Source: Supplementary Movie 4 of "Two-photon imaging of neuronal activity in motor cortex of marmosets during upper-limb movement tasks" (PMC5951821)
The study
The authors train awake, head-fixed common marmosets to move a cursor on a screen with a hand-held manipulandum (left arm), and image neurons in the right motor cortex by two-photon microscopy during the task.

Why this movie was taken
It shows imaging day 10 of a two-target reaching task in marmoset A; Supplementary Movie 3 shows day 1. Left panel: layer 2/3 of primary motor cortex, about 250 µm deep, field 509 × 509 µm, in grey. Neurons express the calcium sensor GCaMP6f from injected AAVs (brighter when calcium rises). Right panel: the task screen, with the cursor (white square), fixation square (grey) and target (green), shown above or below fixation. Acquired at 30 Hz, motion-corrected, each image an average of 60 frames, played at 10× speed. No clock or scale bar is printed.

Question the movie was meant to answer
Does the fluorescence of individual cells change while the animal performs the task, does any change relate to the cursor and target, and how steady is the field?

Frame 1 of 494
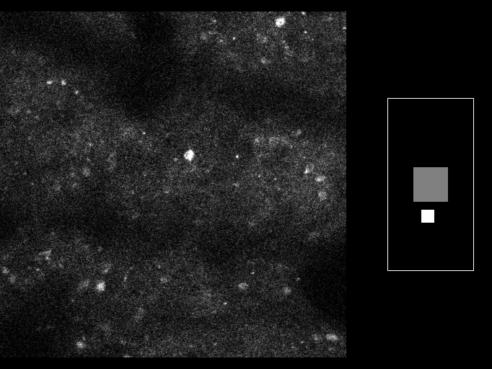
Layer 2/3 neurons of the marmoset's right primary motor cortex help shape commands for the opposite, left arm, which moves the cursor. These cells integrate input from other cortical areas, thalamus and their neighbours, and pass it largely to deeper layers, whose output neurons project to the brainstem and spinal cord. When a neuron fires, calcium enters through voltage-gated channels and binds GCaMP6f, which brightens within tens to hundreds of milliseconds and fades more slowly. The experiment asks whether individual cells' calcium rises with the reach, and whether upward and downward reaches recruit different cells. Each image averages 60 frames, about 2 s, and overlaps its neighbours, so a brief burst is spread over about six displayed frames and its onset is blurred.

At this moment the animal appears to be between reaches: the cursor sits just below the fixation square and no target is shown. Most of the labelled population is dim, with a few bright cell bodies, notably one near mid-field, scattered through a faint haze, probably fluorescent dendrites and axons plus out-of-focus cells. One frame cannot say whether those bright cells are firing, express more sensor or are chronically calcium-loaded; only later changes can separate these. The broad dark bands are probably shadows of overlying blood vessels, useful landmarks for judging how steady the tissue stays.

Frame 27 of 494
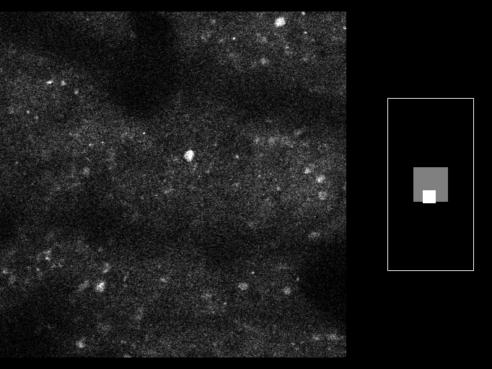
One neuron in the group below the bright cell at the top of the field fires before a downward reach. It starts to brighten as the cursor settles in fixation, is already strongly lit before the lower target appears, and is brightest with the target on and the cursor still at centre. It then fades through the reach as pumps and exchangers clear its calcium. Because the rise begins about six frames (2 s) before the target, the cue is unlikely to start it. Settling at centre, anticipation or preparation could, as could posture or an earlier reward, and one trial cannot separate them.

A neuron beside the mid-field cell and a small spot, possibly a neurite, brighten later, while the cursor is at the lower target, and then fade, which fits the reach or the hold better than the wait. The mid-field cell stays bright throughout, favouring strong expression or chronically high calcium over task-locked firing. Cells and vessel shadows hold position, so tissue drift does not explain the transients.

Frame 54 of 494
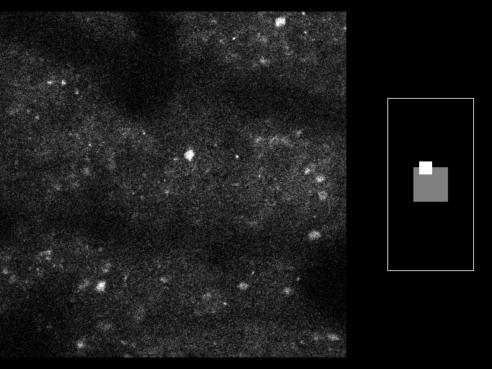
The layer 2/3 neurons fire one after another in an upward-target trial rather than as a block. A cell at the lower edge of the field, near the vessel shadow, starts to brighten once the upper target is shown, while the cursor is still central, and peaks as the cursor moves. A cell above the cluster near the lateral field edge follows, together with a small structure at the opposite edge (lateral here means toward the side of the image; the movie does not give its anatomical axes). A neuron beside the vessel shadow, which brightened weakly during the wait before this trial, peaks last, around the return of fixation, and is still fading. Different cells may therefore follow cue, movement and trial end, although posture or reward expectation could also drive them.

The cursor crosses the target only briefly and settles below centre with the target still above; the screen does not say whether the attempt counted, so upward tuning cannot be inferred. The neuron that fired before the downward reach shows no comparable burst in this wait or trial. The mid-field cell stays bright and the field holds still, so drift does not explain these separate rises.

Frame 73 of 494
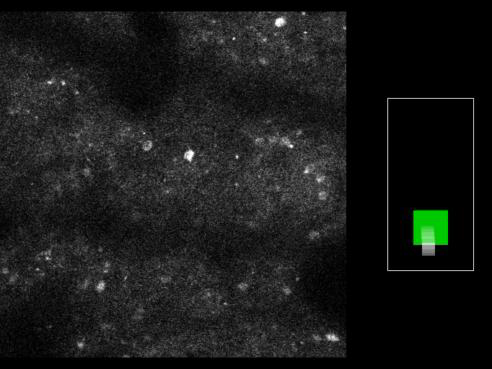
The layer 2/3 neurons again fire in sequence during a second downward trial. A cell at the lower edge, below the vessel shadow, starts to brighten with the lower target shown and the cursor still at centre, peaks as the cursor overshoots the target, then fades. It appears to be the cell that led the upward trial. Its rise leads the cursor by only about two displayed frames, less than the averaging spans, so cue, preparation and movement onset all remain possible. It stayed dark during the first downward reach, so it neither follows one direction nor joins every reach.

The neuron beside the mid-field cell joins only after the cursor has moved, more strongly than in the first downward trial, as does a small spot, possibly a neurite, farther lateral. That neuron lights up as a ring because GCaMP6f is largely kept out of the nucleus, and it is already dimming as the cursor moves back up into the target, suggesting a movement- or holding-related burst.

The neuron beside the vessel shadow clears its earlier calcium. The neuron that fired before the first downward reach shows no clear burst here, so it does not join every wait or downward trial. Cells keep their positions.

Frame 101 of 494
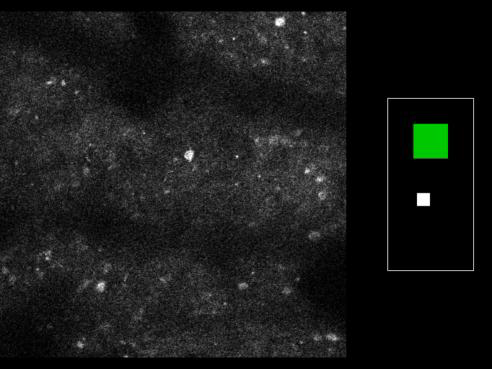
Two layer 2/3 neurons repeat earlier responses, which makes a task link more likely than chance firing. The neuron beside the vessel shadow loads with calcium again after fixation returns, though less than half as strongly as after the upward trial. It peaks with the cursor inside the fixation square and clears once the upper target is on. Its bursts have followed both directions, so trial end, return to centre or reward fits better than reach direction.

The lower-edge cell first clears its earlier calcium and is still dim with the upper target shown and the cursor central. It brightens as the cursor climbs and peaks with the cursor in the target, then fades. This delay favours movement or holding over the cue, again with both directions.

The ring-shaped neuron and the small lateral spot go quiet early and do not join this upward reach, a tentative hint of downward preference. The cursor has now dropped back near centre within the same trial, with the upper target still displayed. Cell positions hold.

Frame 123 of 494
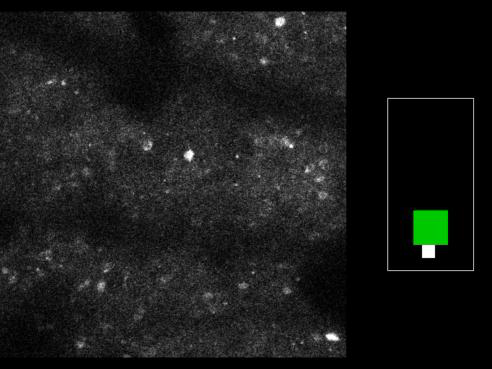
The layer 2/3 neurons replay much of the first downward trial, so this pattern is probably tied to the task rather than to chance firing. The neuron below the bright cell at the top of the field comes first. As in the first downward trial, it begins to brighten when the cursor settles in fixation, before any target, peaks with the lower target on and the cursor still central, then fades. It skipped the second downward trial, so settling at centre or anticipation may drive it, but not reliably.

The lower-edge cell stays dim until just before the cursor moves and then loads with calcium, supporting the movement reading. The small lateral spot brightens with it. The ring-shaped neuron follows, brightest once the cursor has overshot the target; having skipped the last upward reach, it now shows a stronger downward preference.

Before this, fixation returned with the cursor already near centre. The neuron beside the vessel shadow shows no fresh burst then, so return of fixation alone seems insufficient to drive it. Cell positions hold.

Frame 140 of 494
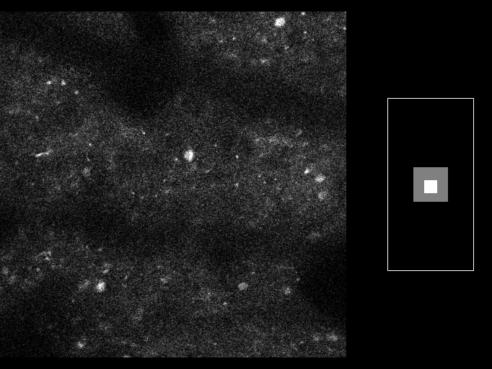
The layer 2/3 neurons recruited by the downward reach now clear their calcium before the arm brings the cursor back. The lower-edge cell begins to dim while the cursor still rests past the target, and it is faint by the time the cursor waits below the returned fixation square. The ring-shaped neuron and the small lateral spot fade over the same stretch. A held arm position therefore seems not to sustain their firing, which favours movement over holding. None of them brightens again as the cursor moves up into fixation, so the lower-edge cell, active in earlier upward reaches, probably depends on reaching for a target rather than upward motion alone.

During that return, a thin process opposite the lateral cluster lights up and stays bright, perhaps a dendrite or axon carrying a calcium signal. A few clustered cells turn from rings into filled profiles, but a slight change in focal depth could cause this and might contribute to the process's appearance. Lateral positions hold.

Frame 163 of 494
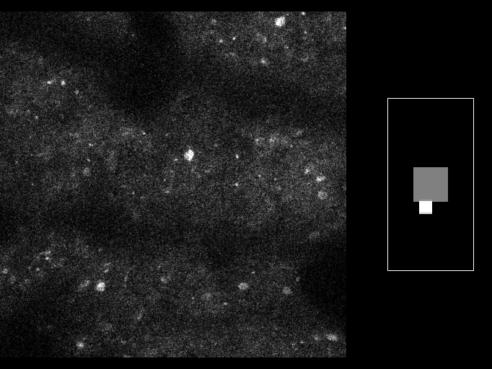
The lower-edge neuron again loads with calcium during a target-directed arm movement. It is dim with the upper target on and the cursor central, and starts to brighten only as the arm throws the cursor quickly past the target and back. It peaks once the cursor has returned near centre, and is fading as the cursor settles lower. This supports a movement link in both directions, though sensor lag and averaging hide whether the outward throw or the return drives it.

The ring-shaped neuron beside the mid-field cell again skips an upward reach, in line with its downward preference. The neuron beside the vessel shadow shows no clear burst when fixation returns after this overshoot, so its earlier bursts need more than trial end; success or reward is one possibility, but the screen does not report either.

The thin process goes dark before the clustered cells return to rings, which favours a brief calcium signal over a shared focus shift, without excluding the latter. Lateral positions hold.

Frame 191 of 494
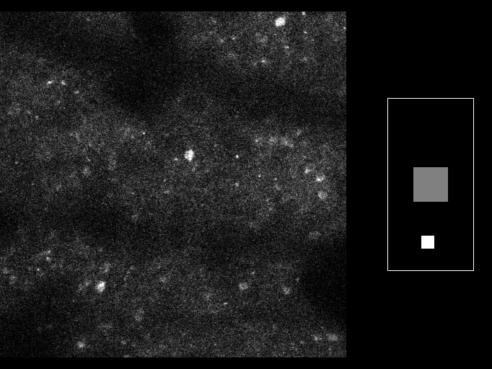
The layer 2/3 neurons again join a downward reach and then clear their calcium while the arm holds still. The lower-edge cell is dim with the cursor in fixation, begins to brighten a frame or two before the cursor leaves centre, and peaks when the cursor is past the target's centre. That lead is shorter than the averaging window, so movement onset alone could explain it and preparation need not contribute.

The ring-shaped neuron lights up only after the cursor has moved, strengthening its downward preference across repeated trials. An elongated structure above the lateral cluster, probably including the earlier lateral spot, brightens with it but outlasts it, and its shape suits a neurite. The cell above the cluster, which fired late in the first upward trial, fires again as the target gives way to fixation, so it may mark the end of a trial in either direction. With the cursor nearly stationary, all fade to near baseline, again arguing against holding.

The neuron below the bright top cell shows no clear burst, so it remains unreliable. The neuron beside the vessel shadow also stays quiet as fixation returns, but the cursor has not re-entered it, so reward and return remain unseparated. Lateral positions hold.

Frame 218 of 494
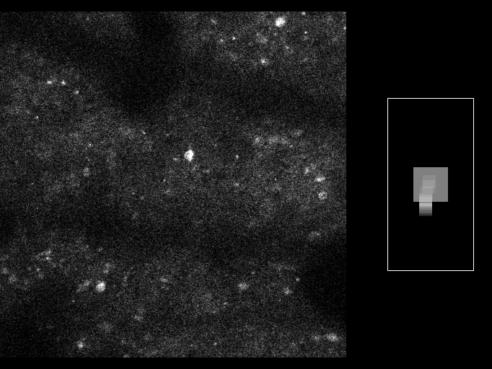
The lower-edge neuron loads with calcium twice during an upward attempt. It first brightens as the arm carries the cursor from centre into the target, dims slightly while the cursor rests there, then climbs to a higher second peak after the cursor has dropped below centre. The two peaks suggest separate bursts for the outward reach and the fall back, so on this trial the return recruits it as well. It is fading as the arm moves the cursor back up into fixation.

The ring-shaped neuron again skips the upward reach, consistent with its downward preference; the large downward fall does not recruit it either. The cell above the lateral cluster fires once more as fixation returns, its third burst near the end of a trial. The neuron beside the vessel shadow showed no clear burst when the cursor re-entered fixation after the downward trial, nor when fixation returned after this one. Re-entering centre is therefore insufficient to drive it, leaving success or reward as a possibility.

The lowest clustered cell changes from filled to ring-shaped while other stable cells subtly change outline, which suggests a slight focus shift more than new firing; lateral positions hold.

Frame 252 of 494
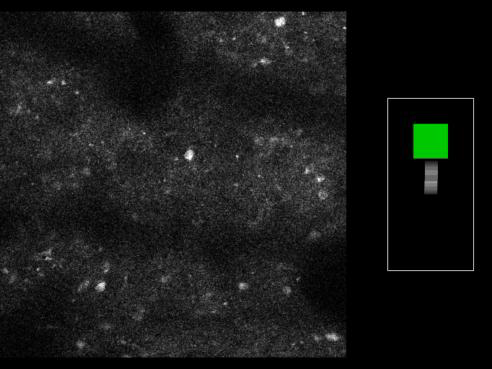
The neuron beside the vessel shadow fires again, but earlier in the trial than before. It is dim as the arm steps the cursor down into the lower target, brightest once the cursor has overshot with the target still shown, and then clears as fixation returns and the cursor re-enters centre. My earlier trial-end reading therefore looks too narrow: overshoot, holding or reward expectation are all possible, and reward delivery is not visible.

The lower-edge cell rises as the cursor leaves centre and is already dimming during the overshoot. It brightens again with the upper target on and the cursor smeared between centre and target, favouring the outward movement over the fall back as its driver on these trials.

The ring-shaped neuron and the elongated structure both stay quiet in this downward reach. The arm descends in slow steps rather than one sweep, so both may need a faster movement, or their direction preference is simply unreliable.

Between the trials, the neuron below the bright top cell brightens moderately as the cursor comes back up toward fixation. Near the edge opposite the lateral cluster, the small structure that joined the first upward trial lights up after the return to centre and then fades. Lateral positions hold.

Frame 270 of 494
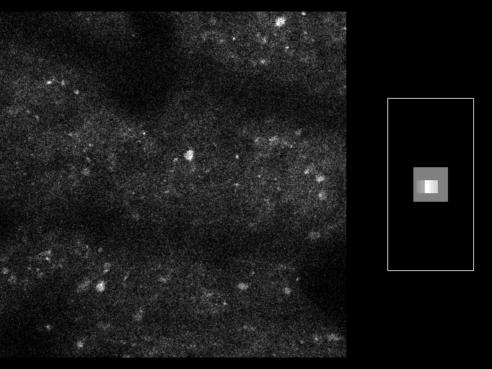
The lower-edge neuron fires with the outward arm movement and then clears its calcium. It is bright as the arm sweeps the cursor up through the target, fading once the cursor is back near centre with the target still on, and dim when fixation returns. Unlike some earlier upward attempts, its decline here accompanies the return, supporting the outward movement as the main driver on this trial. The cursor passes only briefly through the target, and whether that counted cannot be read from the screen.

The neuron below the bright top cell is still partly lit at the start of this upward reach, but it is only clearing the calcium it gained during the preceding wait. That wait led to an upward target, so its firing is not specific to downward trials. The ring-shaped neuron stays quiet. The neuron beside the vessel shadow brightens modestly around the return of fixation and then clears while the animal waits, another weak trial-end response.

The lowest clustered cell changes from a ring to a filled profile around the return of fixation, again more likely a small focus shift than firing. Lateral positions hold.

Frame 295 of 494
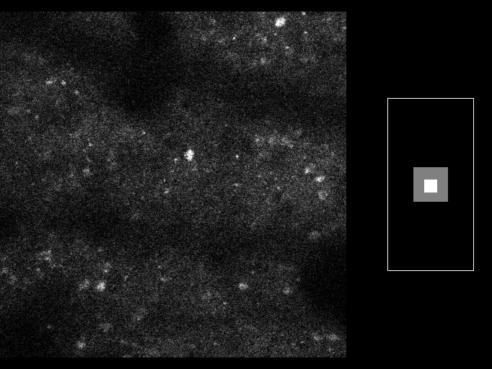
The layer 2/3 neurons overlap in firing during another downward reach, and the ring-shaped neuron beside the mid-field cell rejoins. It is dim with the cursor central and the lower target appearing, lit once the arm has brought the cursor into the target, and still bright as the cursor slides past the lower border. It clears as fixation returns. This partly restores its downward preference: it is biased but unreliable, and overshoot is not needed to drive it.

The lower-edge cell begins to brighten near target onset, about two frames before the cursor leaves centre, peaks with the cursor in the target, then fades. The reach follows the cue so quickly here that, with averaging, cue, preparation and movement cannot be told apart. A lower-field neuron I had not singled out peaks with it and clears more slowly; one trial cannot establish its tuning. A small bright structure near the lower field edge is brightest around target onset, having begun to brighten during the wait, and then fades.

The neuron beside the vessel shadow shows no clear burst as the cursor returns to centre and waits. The lowest clustered cell again turns from filled to ring-shaped without a matching burst, more likely a small focus shift; lateral positions hold.

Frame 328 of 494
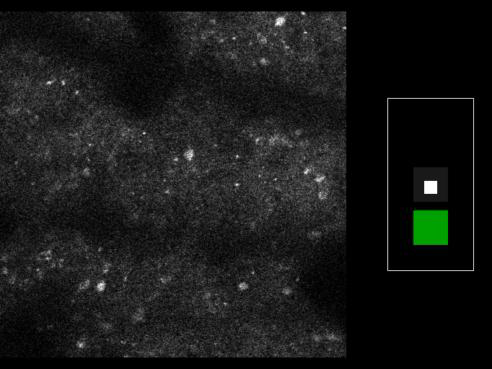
The layer 2/3 neurons stay mostly quiet through this upward reach. The lower-edge neuron rises only faintly, to a small fraction of its usual burst, as the arm lifts the cursor in two steps into the upper target and lets it fall back with the target still on. It has joined most earlier upward attempts, so its movement response varies greatly in strength. The ring-shaped neuron again skips the upward reach, consistent with a downward bias, and the neuron beside the vessel shadow stays quiet through the return.

One lower-field neuron does change, a different cell from the slow-clearing one in the last downward trial. After a slight dimming early in the upward trial, it brightens clearly as the arm adjusts the cursor within fixation. It is still bright as the lower target appears with the cursor waiting at centre. Because its rise begins before that target, the cue alone cannot drive it; small corrective movements or anticipation might.

At the end, the mid-field and clustered cells change outline together, probably a slight focus shift, so small brightness differences there should not be read as firing.

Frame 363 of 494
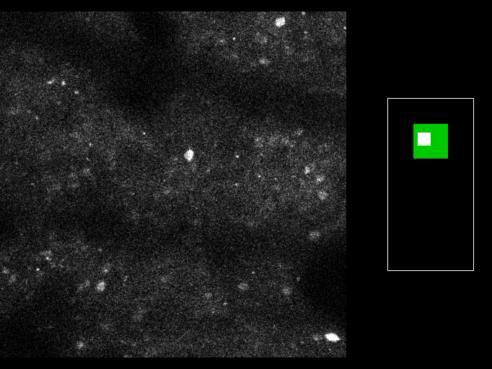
The layer 2/3 neurons fire in sequence through a downward reach that looks like a steady hold. The lower-edge cell is bright with the cursor in the lower target and already fading while the arm holds it there. The ring-shaped neuron lights only faintly, a weak echo of its downward bias. The elongated structure above the lateral cluster peaks during the hold, then fades.

The neuron beside the vessel shadow starts to load with calcium during the hold, peaks as fixation returns with the cursor still below it, then clears, with a second, weaker rise during the upward reach. A rise before the return suggests holding, success or expected reward rather than re-entering centre, though reward itself is not visible.

The lower-edge cell brightens again with the upper target on while the cursor first dips slightly and then leaves centre, and stays bright once it is in the target. The small dip and the averaging can account for its early rise, so a preparatory response is not required. The lower-field neuron lit during the wait dims around lower-target onset and the reach, a hint that it is active while the animal waits. Lateral positions hold.

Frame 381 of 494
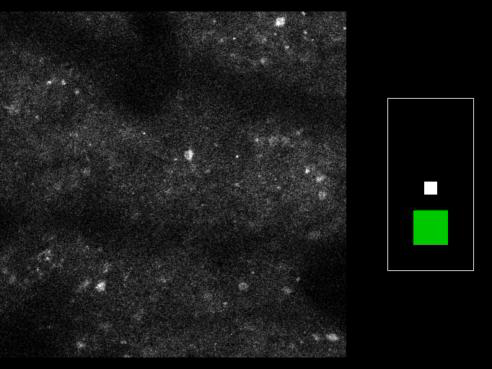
The lower-edge neuron stays calcium-loaded beyond the upward reach, then clears while the arm waits. It is bright with the cursor in the upper target, still bright once the cursor has dropped back with the target on, and bright when fixation first returns. It takes about 10 frames (3 s) to lose half its signal, against 3 to 7 after earlier reaches, so its firing probably extended into the return on this trial, although there is no separate second peak and a larger initial load could also lengthen the signal. It is at its lowest as the lower target appears with the cursor central, and only starts to turn up at the end.

The ring-shaped neuron again skips the upward reach, consistent with its downward bias. A faint structure at the edge opposite the lateral cluster brightens slightly around lower-target onset; one weak occurrence cannot link it to the cue.

The lowest clustered cell turns from filled to ring-shaped as the mid-field cell changes outline, probably a slight focus shift, so the gradual dimming of the cell below the cluster is ambiguous. Lateral positions hold.

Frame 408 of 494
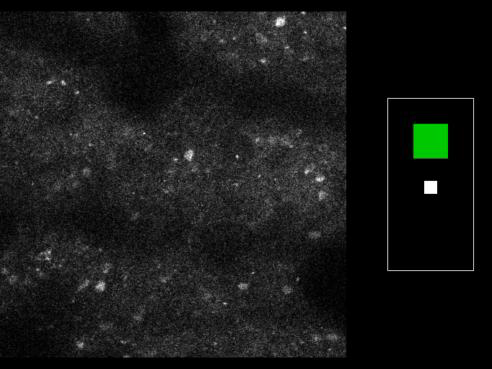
The layer 2/3 neurons replay the downward sequence, this time with the arm holding the cursor steadily inside the target. The lower-edge cell, which still carried a little calcium from the upward reach, brightens strongly from just before the cursor enters and peaks soon after. It then declines while the arm is still holding.

The ring-shaped neuron and the elongated structure above the lateral cluster light up with it, strengthening their downward bias. The ring-shaped neuron has lost much of its signal before the hold ends. The elongated structure fades last, as the trial ends, so holding may contribute to its signal but is not needed for the two cells.

The neuron beside the vessel shadow stays faint during the hold, brightens after fixation returns, and has faded by upper-target onset. Its rise after another apparently clean hold fits success or reward, but reward is not visible. The clustered cells change slightly at the same time, so a focus shift could contribute to this modest rise. The lower-edge cell is dim with the upper target on and the cursor central; lateral positions hold.

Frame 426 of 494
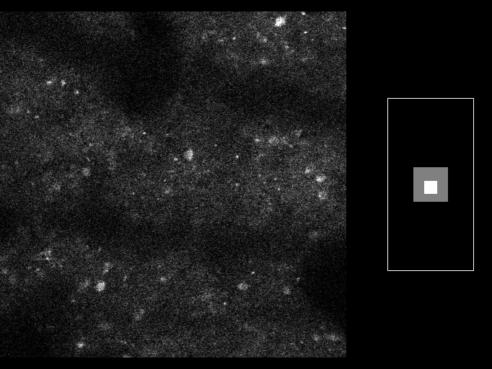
The layer 2/3 neurons reveal what follows when the arm moves the wrong way. With the upper target on, the arm drops the cursor below centre, and the target vanishes almost at once, so this is probably a failed trial. The elongated structure above the lateral cluster brightens during this downward slip, most clearly at its bright tip, and the ring-shaped neuron shows a faint rise with it. Both have been biased to downward reaches, so they seem to follow the arm's downward movement more than the target's position, although one slip is thin evidence.

The lower-edge neuron shows no burst, either in the slip or as the cursor climbs back into fixation, so arm movement alone seems insufficient to recruit it. The slow-clearing lower-field neuron, last clearly lit in a downward reach, brightens modestly while the cursor rests at the edge of fixation, then dims; waiting or small corrections might drive it. The neuron beside the vessel shadow shows no burst, which would fit a success or reward signal.

The lowest clustered cell again turns from filled to ring-shaped, probably through a slight focus shift; lateral positions hold.

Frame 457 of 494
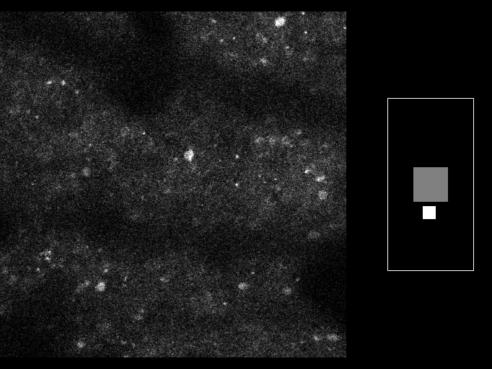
The layer 2/3 neurons fire in sequence through another downward reach, and a delayed start helps separate cue from movement. The lower-edge cell stays dark for about the first second with the lower target on and the cursor waiting. It then ramps slowly around a small slip of the cursor to the edge of centre, and climbs steeply to its peak as the arm sweeps the cursor into the target. The target alone therefore did not trigger its burst, which was probably tied to movement onset, although a weak preparatory ramp cannot be excluded because averaging draws the sweep's calcium back into the wait.

The elongated structure above the lateral cluster climbs with it and stays bright with the cursor at the target's lower border. The ring-shaped neuron begins only with the sweep and peaks a few frames later, strengthening its downward bias and late place in the sequence. The slow-clearing lower-field neuron brightens modestly with them. All have largely faded as the cursor waits below the returned fixation square.

The neuron beside the vessel shadow shows no clear burst; whether the trial was rewarded is not visible. The mid-field and lowest clustered cells change outline around the reach, suggesting a slight focus shift, perhaps from body movement. Their lateral positions hold, and such a shift cannot explain the staggered responses.

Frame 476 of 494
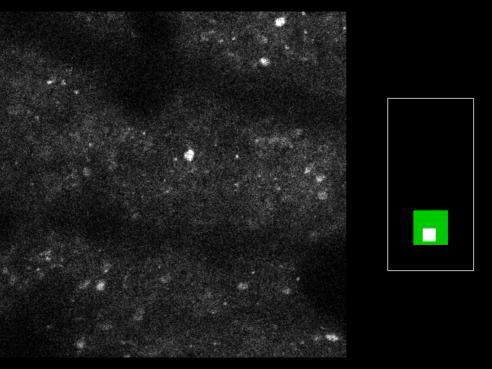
Two layer 2/3 neurons divide this downward trial between them. The neuron below the bright top cell loads with calcium as the arm settles the cursor in fixation, before any target is visible, as it did in its two earlier strong bursts. It is brightest with the target on around the time the cursor leaves centre, and fades only partly while the cursor sits in the target. The cue cannot start this rise. Anticipation, holding at centre or the return movement fit better, and spiking may have continued into the reach. A small structure near the lower field edge brightens over the same wait, as it did before an earlier downward trial.

The lower-edge neuron stays dim as the lower target appears, brightens as the outward movement begins, peaks with the cursor at the target's lower border, and then fades with the target still on. This again supports movement onset over holding.

The elongated structure joins the reach weakly, mainly at its tip, while the ring-shaped neuron barely rises, so their downward bias varies in strength. The neuron beside the vessel shadow stays quiet. From the sweep onward several stable cells blur or change outline, probably a slight focus shift, but lateral positions hold.

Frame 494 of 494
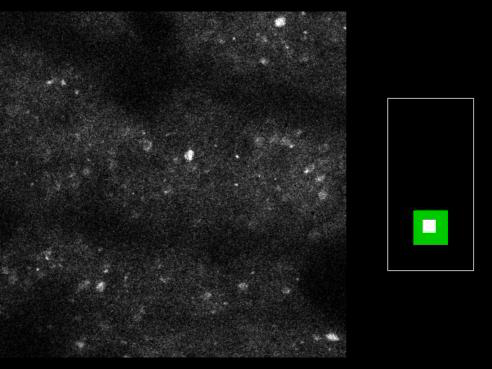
The layer 2/3 neurons clear their calcium while the arm waits, then replay the downward sequence. The lower-edge neuron fades once the cursor is back in fixation and stays dim there. It brightens with the lower target on and the cursor just leaving centre, and is brightest once the cursor is in the target, again fitting movement onset. The ring-shaped neuron lights up only then, keeping its late place and its biased but unreliable downward response. A faint lower-field neuron joins, and the structure above the lateral cluster brightens modestly.

The neuron below the bright top cell fades early in fixation and stays quiet through this wait and reach, so holding at centre or anticipation alone does not reliably recruit it, weakening my last reading.

Across the movie, individual cells' calcium changes with the task, most consistently around reaching, but varies between trials. Cells keep their lateral positions, although small focus shifts limit how far subtle brightness changes can be read. Reward and posture remain unseen.

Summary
Layer 2/3 motor cortex neurons integrate cortical and thalamic input and help shape arm commands passed to deeper output layers. When they spike, calcium enters and brightens GCaMP6f, then pumps and exchangers clear it. Here a sparse set of cells brightened in overlapping sequence as the animal made downward and upward reaches. The lower-edge neuron was the most regular across directions, loading around 10 of 11 downward reaches and most upward ones, but it was silent in the first downward reach (frames 9 to 21), only faintly lit near frame 308 and absent in a wrong-way movement near frame 409. The ring-shaped neuron beside the mid-field cell usually joined later and only in downward reaches (by frames 17, 73, 123, 178, 281, 388, 447 and 494, faintly by 336). It was silent around 228 and barely rose around 470. The elongated structure above the lateral cluster shared this bias more reliably. The neuron below the bright top cell fired in some waits, starting before any target (frames 3 to 11, 111 to 117, 459 to 465). The neuron beside the vessel shadow fired irregularly around holds or trial end. Most other labelled cells showed no clear task-linked change.

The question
The movie answers partly. Individual cells clearly change fluorescence during the task. The lower-edge neuron's rise usually leads the cursor by only one or two displayed frames, less than the roughly six frames (2 s) each image averages, so movement onset explains it without a preparatory response. In the delayed trial it stayed dark for the first second of target display (frames 428 to 431), then climbed with the sweep near 441. The ring-shaped neuron lit in 9 of 11 downward reaches and no upward reach, a clear but imperfect bias. Lateral positions hold from frame 1 to 494. Around most reaches in both directions, however, some stable cells dim and others brighten, probably a small focus shift as the body moves. That shift cannot explain the main bursts: it occurs in the first downward reach without the lower-edge burst. Averaging, few trials, and unseen reward and posture prevent firm tuning claims. Absence of a burst does not prove silence, since population imaging misses most isolated spikes in mouse cortex [PMC8060029].

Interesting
The downward-biased elements may follow the arm's movement rather than the target. Near frame 409 the arm moved down with the upper target on, and the elongated structure brightened, with at most a faint rise in the ring-shaped neuron. In the day-1 movie, what looks like the same ring-shaped neuron also lit during a wrong-way downward movement, but it lit around one upward error too. Falls back from the upper target did not recruit either. Confidence is low to moderate; many wrong-way trials, or a task that reverses the cursor's response to the arm, with muscle recordings, would test it.

The neuron beside the vessel shadow might signal outcome. It fired with either direction around holds or trial end (frames 50, 82, 262, 344, 398) and not after the wrong-way trial. But the target disappears about 10 frames (3 s) after the cursor first touches it whether or not the arm holds, so most trials probably ended alike, and this cell was silent after many of them. Reward expectation does alter macaque motor cortex firing [PMC6595440]. Confidence is low; logging reward and licking, and omitting or delaying reward, would test it.

The mid-field neuron is bright in every task state and also on day 1, yet its signal falls to about half near frame 430 and recovers. Strong expression or chronically high calcium is likely, with focus or slow firing changes adding the variation; a calcium-insensitive marker and electrical recording could separate them.

